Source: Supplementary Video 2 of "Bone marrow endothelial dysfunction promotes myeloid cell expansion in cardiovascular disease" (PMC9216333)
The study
The authors ask whether hypertension, atherosclerosis and myocardial infarction (MI) affect the structure and function of bone marrow blood vessels in mice, and whether this matters for blood cell production. They also test the role of the VEGF receptor VEGFR2 after MI.

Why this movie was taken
It is one of three movies of vascular leakage in the skull (calvarial) marrow of living, anaesthetised mice: control, and two 2 days after MI (coronary artery ligation). This one is labelled day 2 after MI; it is probably the mouse without VEGFR2-blocking antibody, but the caption does not say. Fluorescent albumin (albumin-FITC) was injected into the blood and a single confocal plane followed for 30 s, at 1.2 s per image. For analysis, the first image after injection was thresholded to outline the vessels and divide signal into inside and outside. The colours are not explained; grey is probably signal inside that outline and green signal outside it. Single panel with printed clock, 0 to 30 sec. Scale bar length not given.

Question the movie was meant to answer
How is the albumin signal distributed inside and outside the marrow vessels over the 30 s, and does this change with time or place?

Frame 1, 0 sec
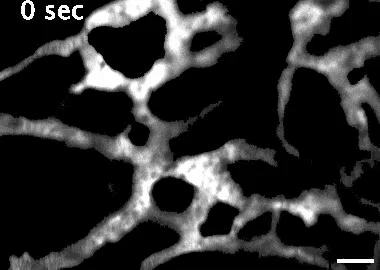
The marrow's blood vessels form a branching, looping network, now filled with albumin-FITC, and the experiment asks how readily their walls let that protein out two days after infarction. Most of these wide, irregular, interconnected channels are probably sinusoids, with the thinner links perhaps narrower capillaries or vessels only grazing the focal plane. In marrow generally, sinusoids are lined by a thin endothelium with little basement membrane and few supporting cells, so blood cells can leave and some plasma protein escapes even in health; in other live imaging, 40 and 70 kDa dextrans leaked readily from marrow vessels but not skin vessels [PMC12625855]. After MI, VEGF acting on VEGFR2 could loosen endothelial junctions further, and extra albumin in the tissue would alter the surroundings of blood-forming cells.

Tracer already fills the branches visible at 0 s, so these are perfused, but a vessel still below threshold would not show, and several branches break off abruptly. Small dark spots within the brightest lumens are probably blood cells, which exclude plasma albumin. Brightness differs between segments, probably reflecting vessel depth and thickness as well as filling. The dark islands enclosed by vessel loops should be haematopoietic tissue, perhaps with some bone, and show no albumin. Because this image probably defines the vessel outline, that emptiness is set by thresholding; it is the baseline for later leakage, not proof of a tight wall.

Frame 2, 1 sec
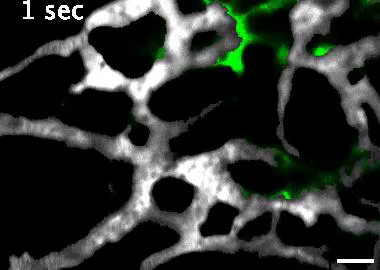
Within about a second, albumin has appeared outside the first-image vessel outline, and only at a few sites. The strongest is a branched patch against the blunt end of a small vessel loop, with smaller spots beside the neighbouring network and a faint haze between vessel ends lower down. Most marrow islands remain dark, so the displayed signal is not appearing uniformly.

Locally opened endothelial junctions could release albumin this way, as VEGF signalling does in other vascular beds. But the main patch is already very bright, sharply edged and branching, which would also fit a vessel that filled late or lay below threshold at 0 s. The fainter haze looks more like leaked protein, though out-of-focus vessels could produce it. Persistence and spread into the tissue would favour leakage.

The vessel signal, including its dark cell-like spots, looks unchanged, so it is probably the first image reused and says nothing about current flow. Tissue right beside most vessel edges is also almost black, where some blur would be expected, so weak signal outside the outline is probably cut off in the display and dark islands may not be empty.

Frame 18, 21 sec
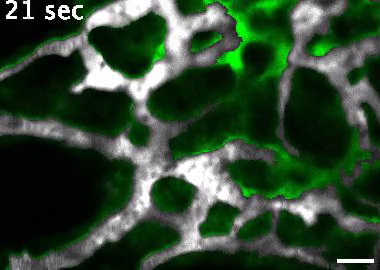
Albumin-FITC now appears across nearly all the small marrow islands, so escape looks widespread but remains uneven. Signal outside the vessel outline barely changes until about 5 s, rises in most islands between about 6 and 10 s, then climbs more slowly. It is strongest beside the early sites and between the lower vessel ends, and forms rims along one side of several vessels. The large vessel-poor area stays dark away from its bordering vessel, as expected if albumin enters across the sinusoidal wall and has had only seconds to diffuse; that area could also be bone.

The near-simultaneous rise has another explanation: more tracer arriving in the blood would brighten out-of-focus vessels and push blurred vessel edges beyond the fixed outline. The one-sided rims begin in the same images as the shared rise, as a slight tissue shift would produce, so a change of focus may add to it. The apparently frozen vessel signal cannot rule this out. The brightest patch persists but keeps its branching shape, which still suits a late-filling vessel. Nothing here identifies VEGFR2 or infarction as the cause.

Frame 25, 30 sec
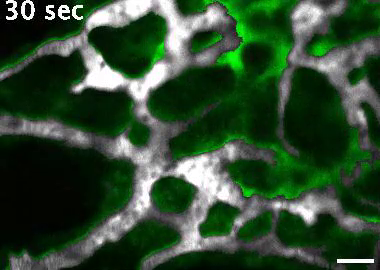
Albumin-FITC climbs slowly outside the vessel outline: over these 9 s most marrow islands brighten only slightly, with no new sites and no advancing front. The slow rise fits continued escape of protein across the sinusoidal wall. The strong slowing, however, suggests that much of the earlier rise followed tracer building up in the blood, including in out-of-focus vessels, because leakage alone should continue while plasma albumin exceeds tissue albumin.

The last second differs from the rest. Between 29 and 30 s the bright patch and spots dim by about a tenth and soften, while dark areas lighten together, even the interior of the large vessel-poor area. A change over the whole scene within one image suits slight focal movement or altered display better than a burst of leakage.

Until then the brightest branching patch keeps its shape. Freely diffusing albumin should probably have softened its border, so a vessel curving around a marrow island remains the better reading. The round area beside the patch brightens slowly like the darkest parts of other islands, so nothing shows that it excludes albumin.

Over the 30 s, then, extravascular signal rises early, then slows, and remains patchy. Whether infarction increased it needs the control; any VEGFR2 role needs the antibody comparison.

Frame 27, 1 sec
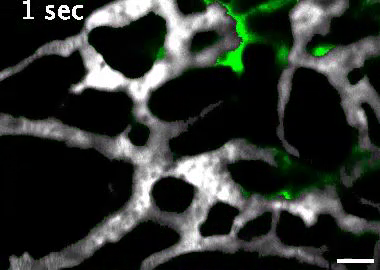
The marrow has not cleared its albumin: the clock returns from 30 to 0 and then 1 s, so the recording is replaying. Clearing that fast would be implausible, since protein in marrow tissue has no route out within a second.

The replay lets the start and end be compared directly. The sites already bright at 1 s are still among the brightest at 30 s, but most islands that are dark at 1 s end with diffuse signal. The area beside the brightest patch is open toward the neighbouring island at 1 s; by 30 s signal runs beneath it, leaving a round darker centre that is no darker than the interiors of the larger islands.

The patch's softer border at 30 s is weak evidence that albumin spread from it, because most of that softening came in the final image together with dimming of other bright sites and lightening of dark areas. A vessel with out-of-focus branches therefore still fits. The vessel signal looks the same at 0, 1 and 30 s, which supports reuse of the first image.

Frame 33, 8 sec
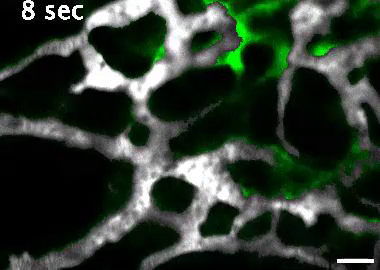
Albumin-FITC signal outside the vessel outline rises in two phases. It changes little up to about 5 s, then from 6 to 8 s faint signal appears almost together in many separate marrow islands. The round and small islands in the lower network fill fairly evenly, while the elongated island touching the brightest patch stays darker. Albumin spreading from that patch should have reached its neighbour first, so the patch is probably not the source. A fresh rise in blood tracer, seen through out-of-focus vessels, could explain the synchrony, as could escape across many sinusoid walls at once.

A small bright spot on the lower vessel fades by more than half within about a second of its appearance at 1 s. Leaked protein would be unlikely to clear that fast, so this was probably passing plasma tracer or slight movement of the vessel edge.

Signal beneath the round dark area grows from the neighbouring vessel's side from about 3 s, before the general rise, nearly enclosing it by 8 s. This makes spread from the brightest patch less likely; a slowly filling capillary or leakage from that neighbour fits better.

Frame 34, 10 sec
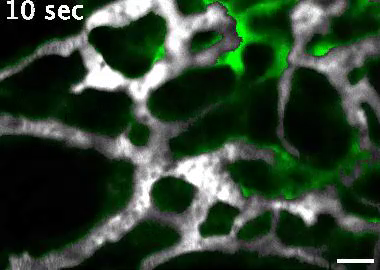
Albumin-FITC signal outside the vessel outline is still in its fast phase, rising within 2 s in most marrow islands at once. The round and angular islands in the lower network brighten almost throughout, while larger islands brighten mainly beside their vessels and keep dark centres. The large vessel-poor area likewise gains a faint margin next to its bordering vessel, with its interior still dark.

Signal graded from the walls is what escape across sinusoidal endothelium followed by short-range diffusion would produce: small islands are never far from a vessel, large ones are. Blur from surrounding vessels carrying more tracer would give the same size dependence, so the pattern does not separate the two. Rims also strengthen along the lower vessel and around the faint, thin branch in the middle, which could be leakage or dim vessel edges brightening.

The brightest patch hardly changes, but it may be saturated, and its elongated neighbour remains comparatively dark, so it still does not look like the source for the other islands.

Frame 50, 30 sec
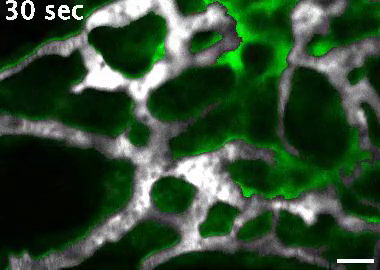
Albumin-FITC signal keeps building outside the vessel outline, but much more slowly, and it builds throughout the islands. The oval island beside the thin vertical vessel and the elongated one near the brightest patch go from nearly black to faintly lit between 10 and 30 s, roughly doubling or more. The small islands, already lit at 10 s, gain at least as much signal in absolute terms. Margins and centres of the large islands rise by similar amounts, so their gradient persists and no front moves inward from the walls in this plane. Albumin escaping from sinusoids above and below as well as beside the islands would fill them this way; slowly rising out-of-focus plasma signal remains possible. The large vessel-poor area brightens mainly near its bordering vessel, and its interior lightens only in the last image, when bright sites dim and the whole scene softens.

The sharp rims need a separate reading. They strengthen mainly along one side of several vessels, including the upper-left branch and both vessels flanking the hazy lower region. Leakage should usually mark both sides, so the rims are probably slight tissue drift past the fixed outline, with plasma inside the vessel counted as outside. The diffuse signal in island interiors is therefore the safer evidence for escape.

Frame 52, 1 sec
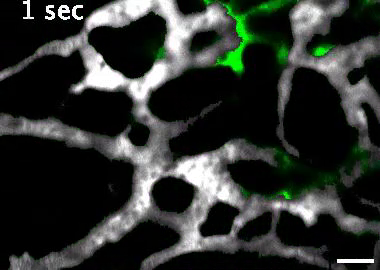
The recording has restarted (30, then 0, then 1 s), so the albumin-FITC loss is not clearance by the marrow. Replayed, the first second again separates two behaviours: the patch beside the vessel loop goes from no displayed signal to nearly its brightest within one image, while most islands stay dark. So abrupt a rise suits plasma tracer entering a vessel by flow better than protein seeping through endothelium, although signal just below the threshold at 0 s would have been hidden.

The 30 s and 1 s images also differ in the central marrow. At 1 s it looks like one dark area, pierced by a thin branch that seems to end blindly. By 30 s, blurred brighter bands continue beyond that branch's tip and below the round dark area, dividing the tissue. These are probably slowly filling or out-of-focus capillaries, though leaked albumin following tissue spaces is possible. I should therefore count only the diffuse signal between such bands as likely escape, and even that may include blur.

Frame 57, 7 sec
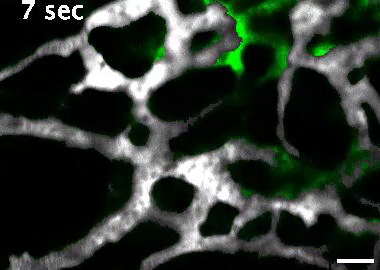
This is the same 1–7 s stretch replayed, and it shows that albumin-FITC does not rise outside the vessel outline at a constant rate. The marrow islands stay almost unchanged to 5 s, then many brighten faintly together at 6 and 7 s. Black islands alone could merely lie below the display's lower limit, but sites already visible at 1 s, such as the haze between the lower vessel ends, also stay level until about 5 s and then climb, so the delay is real. Sinusoids already filled at 0 s and leaking steadily should have raised tissue signal from the start. The delayed, synchronous onset therefore suits a second rise in plasma tracer, adding blur and perhaps driving more escape; a small focus shift is also possible.

Signal beneath the round dark area starts from the neighbouring vessel's side by about 3 s, before the general rise. By 7 s, a very faint band also extends beyond the tip of the thin central branch toward the brightest patch. That early, local course suggests capillaries filling slowly at or near the focal plane, although leaked protein following tissue spaces remains possible.

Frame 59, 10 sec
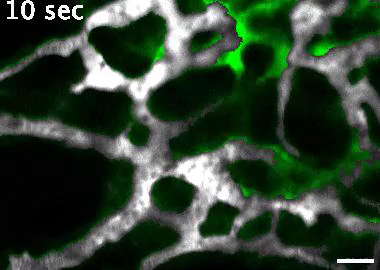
Albumin-FITC signal outside the vessel outline is in its fastest phase, and in this replay the step from 8 to 10 s is larger than that from 7 to 8 s, with many islands rising together. Such acceleration again suits more tracer arriving in plasma, adding blur and probably driving more escape. Thin rims grow in the same steps, but mainly on one side of the vessels, so slight tissue movement accompanies the rise and a change of focus may add to it.

The thin vertical vessel adds a useful contrast. Tissue directly against it brightens on both sides, but only about as much as the darkest interior of the oval island; that island gains most along its far and lower margins, beside wider vessels. Large islands therefore do not brighten beside every vessel. This vessel may be a capillary or arteriole with a tighter wall than a sinusoid, but its small plasma volume would also cast less blur.

On its other side, the band beyond the thin central branch brightens more than tissue nearer the vertical vessel, so that vessel is probably not its source. Near its lower tip, a brighter strand crosses between vessel ends, perhaps an out-of-focus connection.

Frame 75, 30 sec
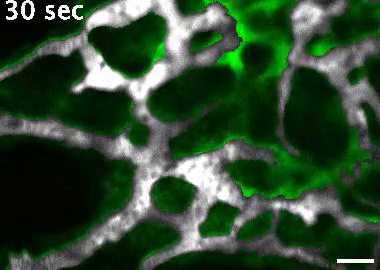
Albumin-FITC keeps accumulating slowly in the marrow between vessels, without a second large jump or an advancing front. From 10 to 30 s the oval island and the tissue on the other side of the thin vertical vessel go from nearly black to faintly lit, and the round dark area lightens much like the darkest parts of those islands. Meanwhile the brightest patch does not grow, but it is close to the display limit and so cannot show whether blood tracer is still rising. The less bright early sites are more useful: the spots beside the junction above the thin vessel and the spot in the upper-left island rise by only about a tenth to a fifth up to 29 s, while island interiors rise by half or more. If those sites hold plasma, blood tracer has nearly levelled off, so continued brightening of the islands favours slow escape across sinusoidal walls. This is tentative, because the identity of those sites is unproven.

In the last image the patch and spots dim while dark areas lighten, which is probably a slight focus or display change rather than biology.

The sharp rims strengthen mostly by about 20–24 s and lie on the same side of several vessels. That shared direction supports tissue drift rather than local leakage.

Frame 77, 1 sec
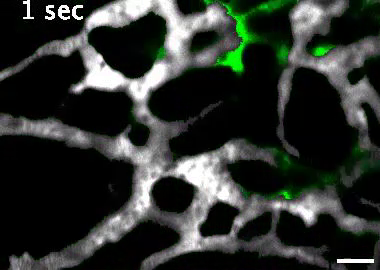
The marrow has not lost albumin here: the clock runs from 30 through 0 to 1 s, so the recording has restarted and this interval adds no new time.

The repeat clarifies where albumin-FITC first appears. The main early sites adjoin places where the first-image vessel outline breaks off: the bright patch continues from the blunt end of the vessel loop and sends a narrow strand toward the neighbouring network, while the lower haze lies between cut-off vessel ends. Blood vessels rarely end blindly, so these are probably missing connections that tracer reached after 0 s, or that lay below threshold then. Side spots and the thin central branch, which gains almost nothing at its tip, do not fit so neatly.

Much of the "outside" signal at 1 s may therefore still be plasma. The islands, nearly dark now and diffusely lit by 30 s, remain the better place to judge escape.

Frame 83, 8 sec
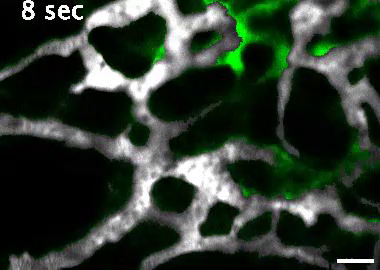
This stretch replays the two-phase rise: albumin-FITC outside the vessel outline barely changes to about 5 s, then many marrow islands brighten together by 7–8 s. That still suits more tracer arriving in plasma, adding blur and perhaps driving more escape.

The upper-left island, enclosed by wide vessels, is a better candidate for a focal leak than the brightest patch. It has a small spot against one wall at 1 s, and by 7–8 s haze grades from there into the interior while the far side stays darker. Protein crossing a weak stretch of sinusoidal wall and diffusing inward would look like this. But the haze grows mostly during the general rise, so an out-of-focus vessel beneath that side remains possible.

The elongated island's end nearest the brightest patch stays dark as its opposite end lightens faintly, again arguing against albumin spreading into it from the patch.

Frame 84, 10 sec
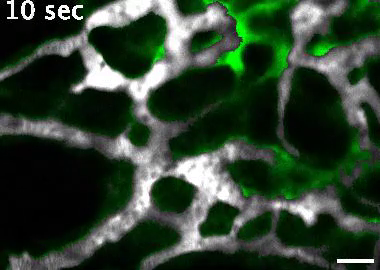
Albumin-FITC signal outside the vessel outline is in its fast phase again in this replay, and the small islands around the widest, brightest sinusoid junction show how it fills them. The round and angular islands brighten across their whole width between 8 and 10 s, with no bright margin moving inward. Albumin crossing only the walls in this plane should light the edges first. Even filling within 2 s therefore fits blur from plasma above and below better, although sinusoids at those depths could also be leaking.

The same junction gains a rim where it faces the central marrow but none where it faces the round island, which again suggests slight tissue drift rather than a leaky wall.

In the large vessel-poor area, a strip beside the bordering vessel brightens much like the small islands, broadest where two vessels meet, while the interior stays dark. The strip may be marrow and the interior bone, but signal fading with distance from the vessel would look similar.

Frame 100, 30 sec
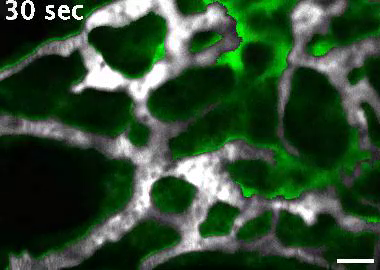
Albumin-FITC rises slowly through all the marrow islands during the slow phase, instead of gathering at new sites or levelling out between them. In the central marrow, the faint bands beyond the thin branch and the dark strip next to the thin vertical vessel climb side by side, so the bands look less distinct by 30 s only because both are brighter; the difference between them persists. In the upper-left island, the haze near one wall and the darker far side also rise together and remain unequal, and the spot at that wall stays bright.

Escaped protein spreading sideways should flatten such gradients. In soft tissues generally, albumin can diffuse tens of micrometres in 20 s, so their persistence suggests that fixed sources, such as vessels just out of focus, set much of the pattern, or that cells and matrix slow the protein here. The shared slow gain could be escape from sinusoids all around the islands, including above and below, but in-plane diffusion from a few leaks does not explain it.

The interior of the large vessel-poor area stays black until 29 s while its margin brightens, which argues against a field-wide background rise up to then. In the last image it lightens slightly as bright sites dim, so that step should not be read as leakage. If the area is bone, albumin would hardly enter, so its darkness says little about its neighbouring vessel's wall.

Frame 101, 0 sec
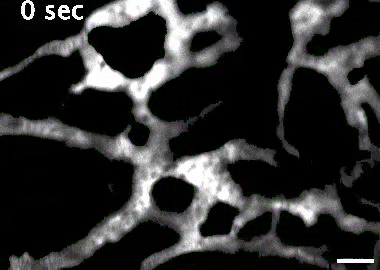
The marrow has not cleared its albumin-FITC: the clock goes from 30 back to 0 s, so the recording has restarted and no new time has passed.

The starting image does help with the early sites. The small vessel loop dims toward its blunt, ragged end, where the brightest patch lies by 30 s, and the vessel above the lower haze fades similarly toward its cut end. Plasma signal there probably falls through the threshold as vessels narrow, leave the focal plane or fill late, so their continuations would be counted as outside. I therefore leaned too heavily on the patch's abrupt rise as evidence of inflow: it may have held subthreshold tracer at 0 s, and the display ranges inside and outside the outline may differ.

The same limit applies to the islands. Their uniform blackness at 0 s hides any albumin already escaped. In the replays they stay black for the first seconds, even right beside bright vessels where blur is expected, so weak signal probably lies below the display's lower limit then too, and only brightening above that limit can inform on leakage.

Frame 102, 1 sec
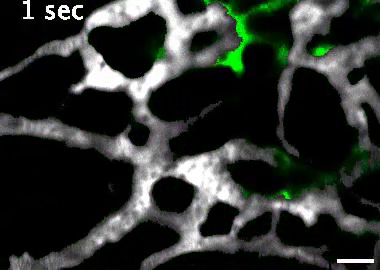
The marrow has not changed state here: this is the first second of the recording again, and the abrupt appearance of albumin-FITC outside the vessel outline could still be tracer that the 0 s threshold hid.

The two side spots now look less isolated than I suggested. They flank the junction at the top of the thin vertical vessel, a bright one in the crook between branches and a dimmer one opposite, and a faint band runs from the brightest patch toward the dimmer spot. A capillary crossing just above or below that junction could explain the alignment, with its plasma counted as outside. Two focal leaks at the branch point remain possible, since the bright spot meets the vessel edge and softens into the tissue.

Most of the thin vessel's length has no albumin beside it. Haze near its lower tip joins the neighbouring vessel's cut end, again suggesting a missing connection rather than leakage from the thin vessel.

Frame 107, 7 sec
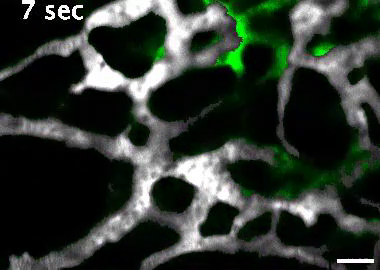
The marrow shows the same first seconds again: albumin-FITC outside the vessel outline changes little to about 5 s, then faint signal appears together in many islands by 6 to 7 s. A late, shared rise still fits more tracer in the plasma better than steady leakage alone.

The two spots flanking the junction above the thin vertical vessel share much of their time course. Both dim after 1 s, the bright one in the crook by about a fifth by 3 s, and both then climb by roughly a quarter to a third by 7 s. Signal that falls and recovers within seconds is more like tracer in moving plasma than protein retained in tissue, so a capillary crossing near the junction remains a good reading, although slight tissue movement could also change both. The dimmer spot also extends around the near side of the round dark area, perhaps as another capillary filling slowly or as protein escaping there.

The small spot on the lower vessel dims mostly within about a second, which fits passing plasma or slight tissue movement rather than leaked albumin.

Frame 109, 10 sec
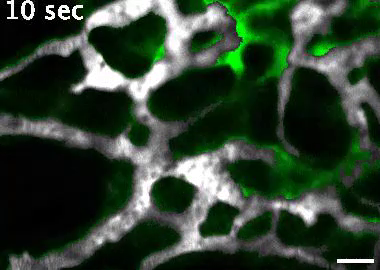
Albumin-FITC signal outside the vessel outline is in its fast, shared rise again. Since images are 1.2 s apart, the printed 7, 8 and 10 s are probably equal steps, so the larger gain in the second step is a real acceleration and not a longer wait. It still suits tracer building up in plasma, adding blur and probably driving more escape.

The elongated island limits how far that blur reaches sideways. Its end and upper side stay nearly black right up to the brightest patch and the bright vessel loop, with a sharp border, so in-plane vessels evidently cast little light into neighbouring tissue. The tissue across the thin central branch brightens more, almost throughout. Its signal therefore probably comes from vessels directly above or below, or from albumin that has escaped. My suggestion that blur from surrounding vessels could explain the island gradients now needs such out-of-plane vessels. The wall facing the elongated island shows no sign of rapid leakage here.

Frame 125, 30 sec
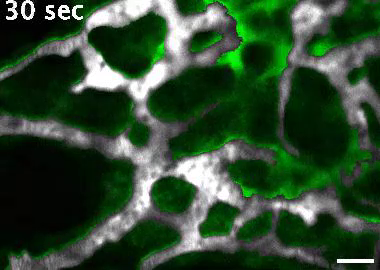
Albumin-FITC keeps rising slowly in the marrow without evening out. In the hazy lower region, the pocket next to the widest sinusoid brightens from 10 to 30 s about as much as other islands do, yet it stays well below the haze at the cut vessel end, and the difference between them hardly shrinks. Freely spreading protein should have narrowed that contrast unless cells or matrix slow it, so much of the haze is probably plasma in a connecting vessel slightly out of focus.

The elongated island gains a similar amount. It goes from nearly black to faintly lit, most along its lower side and least at the end facing the brightest patch, which again argues against that patch as its source. Because in-plane vessels cast little light sideways here, this slow gain, shared by pocket and island alike, suggests albumin escaping from many walls or more plasma signal from vessels above and below. Part of the lightening of the darkest areas comes in the final image, when bright sites dim, and should not be counted.

The rims again strengthen along matching sides of the two vessels flanking the haze, as tissue drift would produce.

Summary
Wide, interconnected vessels, probably mostly sinusoids, carry albumin-FITC through skull marrow. Their thin endothelium normally lets some plasma protein reach blood-forming tissue; 40 and 70 kDa dextrans also leak from marrow vessels in uninjured mice [PMC12625855]. At 0 s tracer fills the network that probably defines the fixed vessel outline, so tissue is black by construction. By 1 s bright signal lies outside that outline at a few places, mainly where vessels appear cut off; much of it is probably plasma in unmasked vessels, and several of these sites dim briefly before rising. Little changes until about 5 s. From about 6 to 10 s many marrow islands brighten together, fastest between 8 and 10 s, suggesting more tracer in plasma, out-of-focus signal and perhaps faster escape. Sharp rims along matching vessel sides begin in the same images and are probably tissue drift, so a focus shift may add to the rise. From then to 29 s all islands climb slowly, edges and centres alike, while the large vessel-poor interior stays dark. The last image dims bright sites and lightens dark ones together, probably a focus or display change. Later restarts of the clock are replays.

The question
Partly. Albumin signal outside the first-image outline increases with time and is patchy: strongest beside the small vessel loop, the junction above the thin vertical vessel and the lower cut vessel ends, weaker in enclosed islands, and absent deep in the vessel-poor area until the last image. The slow brightening of island interiors from 10 to 29 s is the best evidence for leakage, because island signal rises by half or more while the unsaturated vessel-like sites rise by about a fifth or less. But gradients within and between islands persist instead of flattening, and out-of-focus plasma, late-filling vessels and drift are not excluded. The inside signal appears to be the first image reused, so its time course is not shown. The control movie also gains signal in its marrow islands, rising steadily without a shared 6–10 s jump, and the other post-infarction movie shows less. With one field each and unknown display scaling, these movies alone cannot show an effect of infarction or VEGFR2.

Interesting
1. The shared rise starts only after about 5 s, and sites already visible earlier show the same delay. It could reflect a second wave of circulating tracer or a focus shift, since tissue drifts in the same images. I am confident of the timing, less of the cause. Unmasked vessel intensity, imaged beside a large dextran that leaks less, would test it.

2. A round area beside the brightest patch looks like a cell or bone that excludes albumin, but it lightens much like the darkest parts of other islands. It is more simply a small marrow island ringed by bright vessels. I am fairly confident that exclusion is not shown. A depth stack with CD41 labelling and second-harmonic imaging of bone collagen would settle its identity.

3. Tissue flanking the thin vertical vessel stays dimmer than small islands between wide vessels, although it rises in the same images. Wall tightness may differ by vessel type, but less plasma blur around a thin vessel could look the same, so confidence is low. Arteriole and sinusoid markers (Sca-1, endomucin) with three-dimensional imaging and leakage measured per wall area would test this.

